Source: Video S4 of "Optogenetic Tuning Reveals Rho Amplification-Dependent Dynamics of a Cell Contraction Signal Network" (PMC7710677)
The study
The authors combine light-controlled perturbation, live imaging and mathematical modelling in adherent human U2OS osteosarcoma cells to study the signal network of GEF-H1 (an activator of Rho), the GTPase Rho and myosin that controls local cell contraction.

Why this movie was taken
It tests a model prediction by changing the amount of GEF-H1 available in the cytosol of one living cell. Cells express a LOV2 domain anchored to mitochondria, a microtubule-binding-deficient GEF-H1 (mCherry-Zdk1-GEF-H1 C53R; top panel) and a Rho activity sensor (mCitrine-Rhotekin-GBD; bottom panel). Zdk1 binds LOV2 in the dark; blue light is meant to release it from mitochondria. Light at 427 nm is raised in steps of 400 s from 0% to 100%; time and light level are printed above the panels. Both panels show the same field by TIRF microscopy (near the coverslip) in false colour, apparently dark purple for low signal to yellow-white for high; no colour scale is given. One frame every 10 s, from -6:40 to 46:30 min:sec. Scale bar 10 µm.

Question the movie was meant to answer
How, if at all, do the GEF-H1 signal and the level, pattern and timing of the Rho sensor signal change as the light is stepped up?

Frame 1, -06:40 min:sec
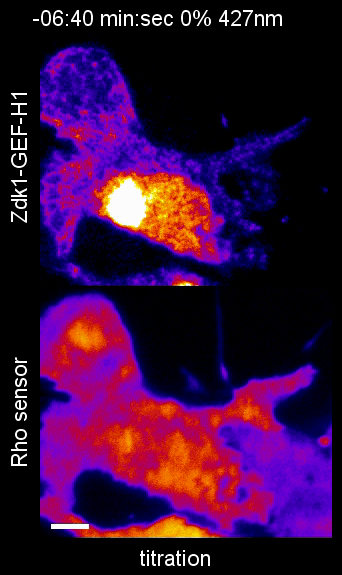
These U2OS cells carry a switch on a contraction circuit. GEF-H1 loads Rho with GTP, and active Rho, through effectors such as ROCK, drives myosin II to contract cortical actin. Other work indicates that active Rho also recruits GEF-H1 to the membrane, giving fast positive feedback, while myosin competes with Rho for GEF-H1 and acts as a slower brake [PMC13646499]; together these can make the network excitable, producing pulses or waves. Normally microtubules hold GEF-H1 inactive. The C53R mutant escapes that control, so here the mitochondrial LOV2 anchor takes over, and graded light should set how much GEF-H1 reaches the plasma membrane.

At 0% light the anchor should be holding most of the GEF-H1. The central cell holds a saturated mass beside a mottled area, probably crowded mitochondria that lie close enough to the coverslip for TIRF to detect, though an aggregate is possible for the mass. GEF-H1 continues at a lower level into its flank and the rounded lobe above, and a lobe below also carries some, while the right-hand neighbour shows almost none and has only a low, even Rho sensor signal. The sensor forms broad, moderate patches in the central cell and both lobes, but they do not follow the GEF-H1 pattern, so this baseline need not reflect GEF-H1 activity; unbound sensor and closeness to the coverslip also contribute. No sharp band or front of sensor crosses the central cell, but one frame cannot show whether Rho is pulsing.

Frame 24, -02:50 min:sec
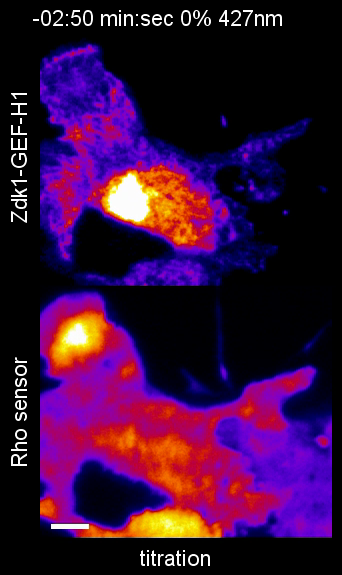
The central cell keeps its GEF-H1 largely sequestered in the dark: the saturated mass and mottled area persist, with only slow rearrangement of the mottled part, probably mitochondria shifting. Its Rho sensor patches fade and drift a little over nearly four minutes, but no pulse or travelling front appears. With little free GEF-H1, feedback is probably too weak to fire the network.

The rounded lobe above behaves differently. Its Rho sensor climbs steadily to saturation in one broad patch, without falling back, while its margin changes from rounded to angular and gathers a thin rim of GEF-H1. GEF-H1 does not rise within the patch itself, so local GEF-H1 recruitment is an unlikely cause. Another Rho activator could be responsible, but the lobe may simply be bringing more membrane or sensor-rich cytoplasm close to the coverslip as it reshapes. The cells therefore remodel before any light, and later increases must be judged against this drift.

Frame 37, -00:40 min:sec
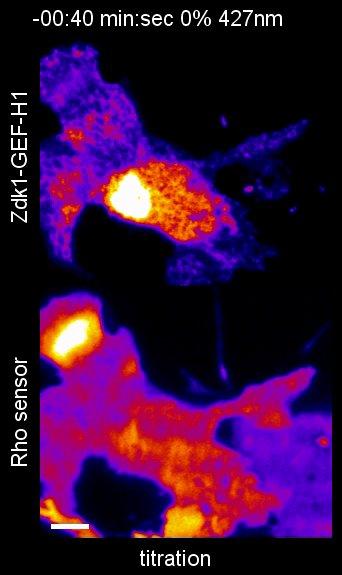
The central cell stays in its quiet, anchored state to the end of the dark period. Its GEF-H1 mass remains saturated and the mottled region only shifts slightly outward at its far end, as crowded mitochondria might. Its Rho sensor patches rearrange modestly, with no front or repeated pulse, although the cell's far lower end creeps brighter before any light. This is the baseline to compare with the light steps.

The lobes around it are still remodelling. The one below steadily withdraws along the free edge, widening the cell-free gap, while its remaining part keeps a high Rho sensor signal. Rho-driven myosin contraction could cause this, but loss of adhesion or thickening of a rounding cell would look similar.

In the upper lobe, the sensor patch widens and stays saturated without turning off, even as the thin GEF-H1 rim breaks into a few spots. That further weakens any link between the rim and the patch, and the persistence argues against an excitable pulse, though saturation could hide fluctuations.

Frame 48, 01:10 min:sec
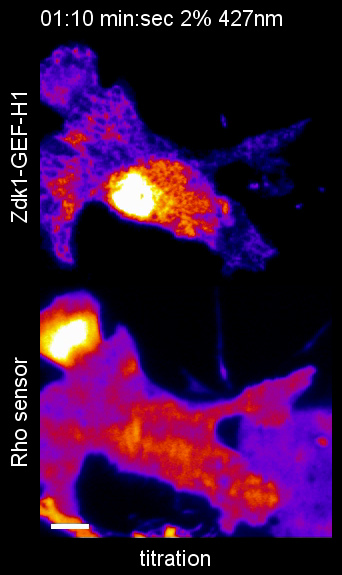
The first light step has barely loosened the anchor, if at all. In the central cell GEF-H1 stays concentrated in the saturated mass and mottled region, with no gain on the flank away from the mass. At 2%, LOV2 probably rebinds most Zdk1 soon after releasing it. The Rho sensor shows no front or overall rise. The cell's far lower end, already brightening in the dark, reaches its highest level around 00:00–00:50 and then softens slightly, too early, weak and isolated to call a light-driven pulse.

The main event is retraction of the lower lobe. Its sensor-rich patch is already shrinking before the light comes on and is gone by 00:20, its GEF-H1 disappears with it, and the gap then changes slowly. The light therefore did not start it. Contraction or loss of adhesion could pull this lobe in, and losing its contact area itself removes TIRF signal. Its last remnant lies against the central cell's far lower end, so it may be part of that cell, though a cell lying mostly outside the field is also possible.

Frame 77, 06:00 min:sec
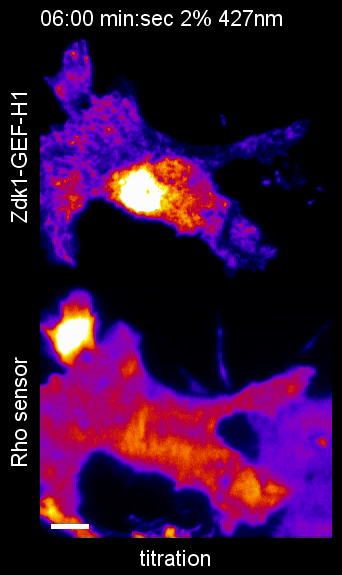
At 2% light the central cell still keeps most of its GEF-H1 in the saturated mass and mottled region, and GEF-H1 on the flank away from the mass does not rise at all, so the anchor probably still outcompetes release. The Rho network does not fire: no front or pulse crosses the cell, and its central streak of sensor only becomes slightly brighter and more continuous.

The far lower end keeps its raised Rho sensor, with small fluctuations, to 06:00. That level was reached in the dark, before any light, so freed GEF-H1 is unlikely to explain it. Denser GEF-H1 patches become clear there only by 05:10, long after the sensor rise; incoming mitochondria or closer adhesion could explain them.

The upper lobe now draws in, narrowing and becoming spiky while its Rho sensor patch compacts but stays saturated. GEF-H1 thickens inside the shrinking lobe too, which suits crowding or rounding of its cytoplasm as well as Rho-driven contraction; its remodelling began in the dark. The gap beside the right-hand neighbour also widens.

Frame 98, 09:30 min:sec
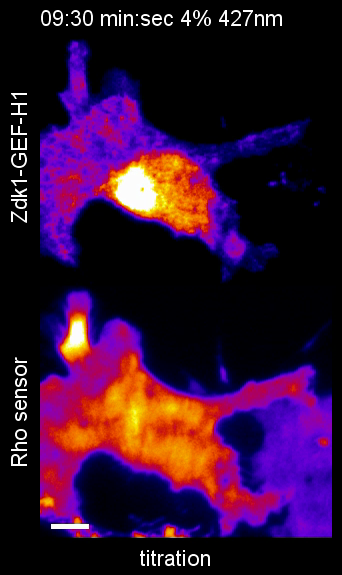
At 4% light the central cell gives its first broad Rho response, so release is probably beginning to outpace recapture by the anchor. GEF-H1 on the flank away from the right-hand neighbour, flat in the dark and at 2%, starts to climb within about 40 s of the step and looks smoother, as partial release would predict. Rho sensor patches rise on the same flank within about 30 s. The upper one fades again by 08:20, then the central body climbs quickly by 09:00 and stays high. This shifting activity hints at a network nearing excitability, but no clean front or repeated pulse is visible. The right-hand neighbour, with almost no GEF-H1, shows no comparable response, which argues against a general light artefact.

The far lower end lets go between about 08:10 and 08:30 and pulls back, probably through contraction or lost adhesion. Its sensor falls, while its GEF-H1 gathers into a compact knob. The upper central body brightens in both channels over the following half-minute, so reshaping toward the coverslip may add to the response there. The upper lobe keeps thinning, continuing its pre-light retraction.

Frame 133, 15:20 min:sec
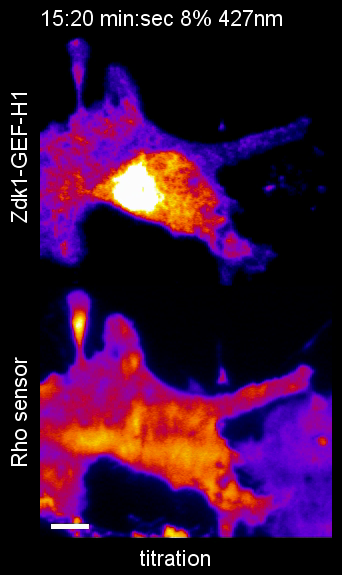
The central cell's Rho network now turns off and back on locally, behaviour closer to an excitable pulse than anything earlier. Under 4% light, the sensor streak and patches on the side away from the right-hand neighbour fade by 11:30 and the upper central body falls back too, while the lower central body stays high. That side remains mostly quiet until after the 8% step at 13:20. Then, between 14:20 and 15:20, a band rises quickly along its concave free edge, where a patch had faded earlier. Slow myosin-linked inhibition could explain the fall, and extra freed GEF-H1 the second rise, but one recurrence does not establish a rhythm or prove that light caused it.

GEF-H1 keeps climbing gradually across this side, as continued release predicts, with a small extra rise along the new band, consistent with local recruitment. The saturated mass also expands, so anchor release is not simply emptying it; thicker or closer cell body may contribute.

The upper lobe thins to a bulb on a narrow neck and its sensor signal shrinks, continuing its retraction. The right-hand neighbour spreads into the gap without a Rho sensor surge.

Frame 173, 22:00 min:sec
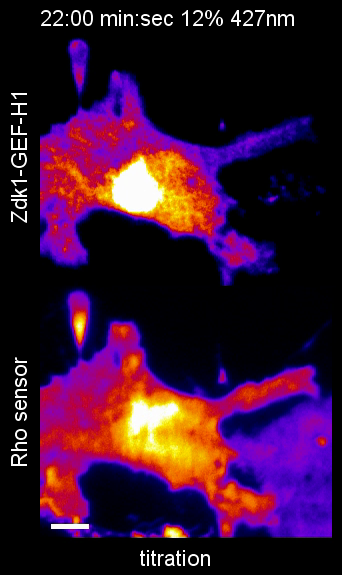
The central cell's Rho network completes a pulse, rests, then fires much harder, as expected of an excitable circuit pushed closer to threshold. At 8% light, activity passes from the band along the concave free edge into the central body by 16:30, then toward the base of the upper protrusion by 17:30 as the original band goes dark. By 18:40 this side is quiet, though the central body keeps a raised Rho sensor signal. This displacement looks wave-like, with inhibition, perhaps through myosin, following activation.

After the step to 12% at 20:00, the sensor rises only slightly by 20:50, but saturates across the upper central body by 22:00. More free GEF-H1 probably strengthens feedback. GEF-H1 brightens modestly beside the burst and toward the far side, but the saturated mass overlaps the burst and hides local recruitment. The right-hand neighbour stays steady, again arguing against a light artefact.

The upper protrusion shortens and blunts from about 18:40, before the burst, so that burst did not start it.

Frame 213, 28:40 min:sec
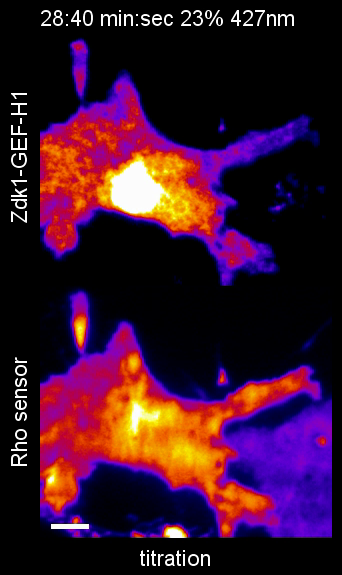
The central cell's Rho network fires as a travelling pulse, shuts off, then re-ignites, the clearest excitable behaviour so far. Under 12% light, the burst leaves the upper central body and splits: one part saturates the lower central body by 23:00, the other runs along the concave free edge to the far flank by 23:10–23:50. By 24:10 both have collapsed, and the cell stays relatively quiet through 25:20. Positive feedback probably spreads the activation while slower inhibition, perhaps through myosin, ends it. The sensor starts recovering by 26:30, just before the 23% step at 26:40, so that step did not start this second rise, though it may strengthen it. The lower central body peaks first, at 27:10, and the upper body at 28:10, near the first burst's site but over a smaller area.

GEF-H1 keeps rising gradually on the side away from the right-hand neighbour, as release predicts. A much weaker, brief GEF-H1 rise rides on this where Rho fires, along the concave edge near 23:10 and in the upper body near 28:00, consistent with recruitment by active Rho. The lobe beside the concave edge shortens and rounds as both signals increase there, consistent with contraction or thickening.

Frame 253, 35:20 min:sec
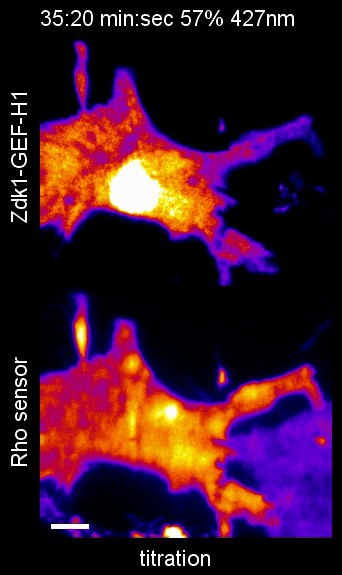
The central cell's Rho network keeps cycling as waves that cross the cell, with no sustained activation despite rising light. At 23% the upper-body burst sweeps out to the flank away from the right-hand neighbour at roughly 8–9 µm per minute, reaching it by 30:00–30:30 and leaving quiet behind by 31:20. The next wave runs the other way: it starts on the concave edge by 32:00, enters the lower central body by 33:10, just before the step to 57%, and saturates the upper central body at 34:10–34:30. By 35:20 it has shrunk to a small spot. Slow myosin-linked inhibition probably sets the rest. Upper-body peaks at 22:20, 28:10 and 34:30 come about 6 min apart, ever sooner after each 6:40 step, which favours an intrinsic rhythm, though more light could also hasten firing.

GEF-H1 rises across the body, and a faint GEF-H1 wave travels with the Rho wave to the flank and returns with the 34:10 burst, supporting recruitment by active Rho. Threadlike structures, probably mitochondria, suggest some remains anchored.

The lobe beside the concave edge, already shrinking, collapses faster once the wave arrives beside it near 30:00, from about 100 to 50 µm² by 33:20. Rho-driven contraction would fit, as would lost adhesion. The neighbour remains steady.

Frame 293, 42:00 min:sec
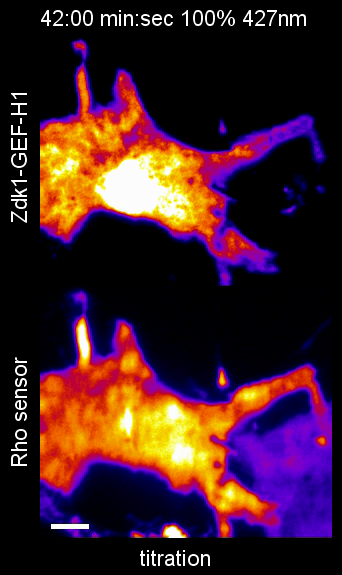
The central cell's Rho network shifts from discrete bursts toward a slower, more sustained rise. The small spot left from the last burst fades by 36:30. Sensor signal then rebuilds across the central body from about 37:30 and stays up: a lower patch is clear by 38:40, the upper spot returns by 39:50, and neither turns off by 42:00. No wave crosses the cell. The rise begins under 57% light, before the 100% step at 40:00; afterward it strengthens and spreads to the side away from the right-hand neighbour. Plentiful GEF-H1 may now hold Rho active despite myosin-linked inhibition, though a slow pulse that has not yet ended is possible.

GEF-H1 climbs gradually, then steps up across the whole cell between about 40:50 and 41:50, together with the sensor and without spreading as a front. Its mottled regions and saturated mass brighten as well, so closer or thicker cell body could raise both signals. The thin upper protrusion's sensor saturates too. The neighbour's sensor remains steady, and the central cell's outline changes little, so the higher signal brings no obvious whole-cell contraction.

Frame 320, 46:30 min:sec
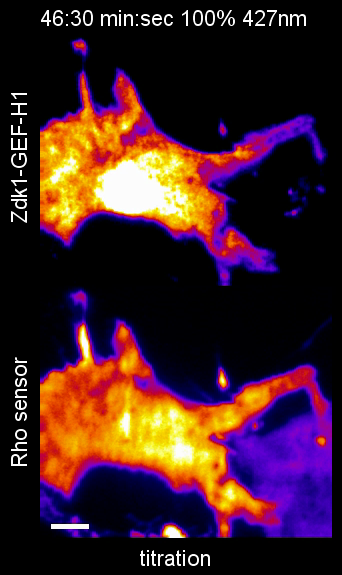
At full light the central cell holds its Rho network in a raised state with shallow fluctuations, instead of firing and resting. Its brightest Rho sensor patches soften by 44:20–45:00, but the central body never goes quiet as it did between earlier bursts. The lower patch then recovers by 46:30, and the sensor also rises on the side away from the right-hand neighbour. This strengthens the sustained reading and makes a single unfinished pulse less likely. Abundant free GEF-H1 probably keeps activation ahead of myosin-linked inhibition, although 6.5 minutes cannot exclude slow or damped pulsing.

GEF-H1 stays high, dips slightly and brightens again at the end, roughly in step with the sensor. Recruitment by active Rho would fit, but the saturated mass shrinks and expands too, so changing distance from the coverslip could contribute. The neighbour remains steady.

The thin upper protrusion narrows while its sensor stays bright, but the main cell outline barely moves, so sustained Rho activity brings no visible whole-cell contraction.

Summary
Free GEF-H1 activates Rho. Active Rho recruits more GEF-H1, while myosin acts as a slower brake [PMC13646499]. Here a mitochondrial anchor holds GEF-H1 back, and light should release it.

In the dark and at 2%, the central cell's Rho sensor patches drift without firing and its outlying GEF-H1 stays flat, while the upper and lower lobes remodel independently of light. At 4% (from 06:40), GEF-H1 outside the saturated mass starts a steady climb and sensor patches rise and fade locally. At 8%, activity passes from the concave edge into the body and fades (15:20–18:40). At 12%, a strong burst saturates the upper body by 22:00, splits toward the lower body and far flank by 23:10 and collapses by 24:10. The upper body peaks again at 28:10 (23%), sending a wave to the far flank by 30:30, and at 34:30 (57%), after a wave running the other way. From about 37:30 the sensor climbs and stays high with shallow fluctuations to 46:30. Feedback probably drives the bursts; abundant GEF-H1 may finally outweigh inhibition.

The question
The movie answers largely yes for this cell. On the flank away from the mass, GEF-H1 is flat to 06:40, then climbs through every step from 4% to 57%, roughly doubling on the display scale by 20:00, and levels off at 100%. The Rho sensor changes in kind: drifting patches (-06:40, 01:10), local shifting activity (15:20), travelling bursts separated by rest (22:00–34:30), then a sustained high level (46:30). A published model of this network likewise goes from stable to oscillating and back to stable as total GEF-H1 rises [PMC11966648]. A faint GEF-H1 rise travels with the Rho bursts, as feedback recruitment predicts; bright sensor outside the GEF-H1-rich cell gives no GEF-H1 signal, which argues against channel bleed-through. The neighbour with almost no GEF-H1 stays steady.

Strong peaks came about 6 min apart, less than the 400 s steps and ever sooner after them, and some rises began before a step. In another movie of the study, a cell repeats pulses about every 4–5 min under constant light. Both favour an intrinsic rhythm, though a step could still hasten firing. Coverslip distance, saturation, one cell and a short 100% period limit the conclusion.

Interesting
1. Bursts recur near one site in the upper central body (22:20, 28:10, 34:30), yet this site does not always start them: activity comes first in the lower body near 27:10 and on the concave edge near 32:00. It looks like an amplifying hot spot, perhaps rich in GEF-H1 or poor in myosin, rather than a pacemaker. Confidence is good for the order, low for the cause, because the GEF-H1 mass overlaps it. Local illumination elsewhere and a membrane reference marker would test it.

2. The upper lobe's Rho sensor saturates in the dark, then stays concentrated as the lobe thins to a neck and thread. Rho may drive this retraction without freed GEF-H1, or cytoplasm may simply crowd there. Confidence is low. ROCK inhibition and a non-binding sensor would separate these.

3. Sustained Rho activity at 100% barely moves the main cell outline, whereas the lobe beside the concave edge collapsed faster after a Rho wave arrived near 30:00. Adhesions may bear the tension, or a passing wave may contract more effectively than a steady signal. I am fairly confident of the outlines, not the mechanism. Traction force microscopy with labelled myosin would test it.

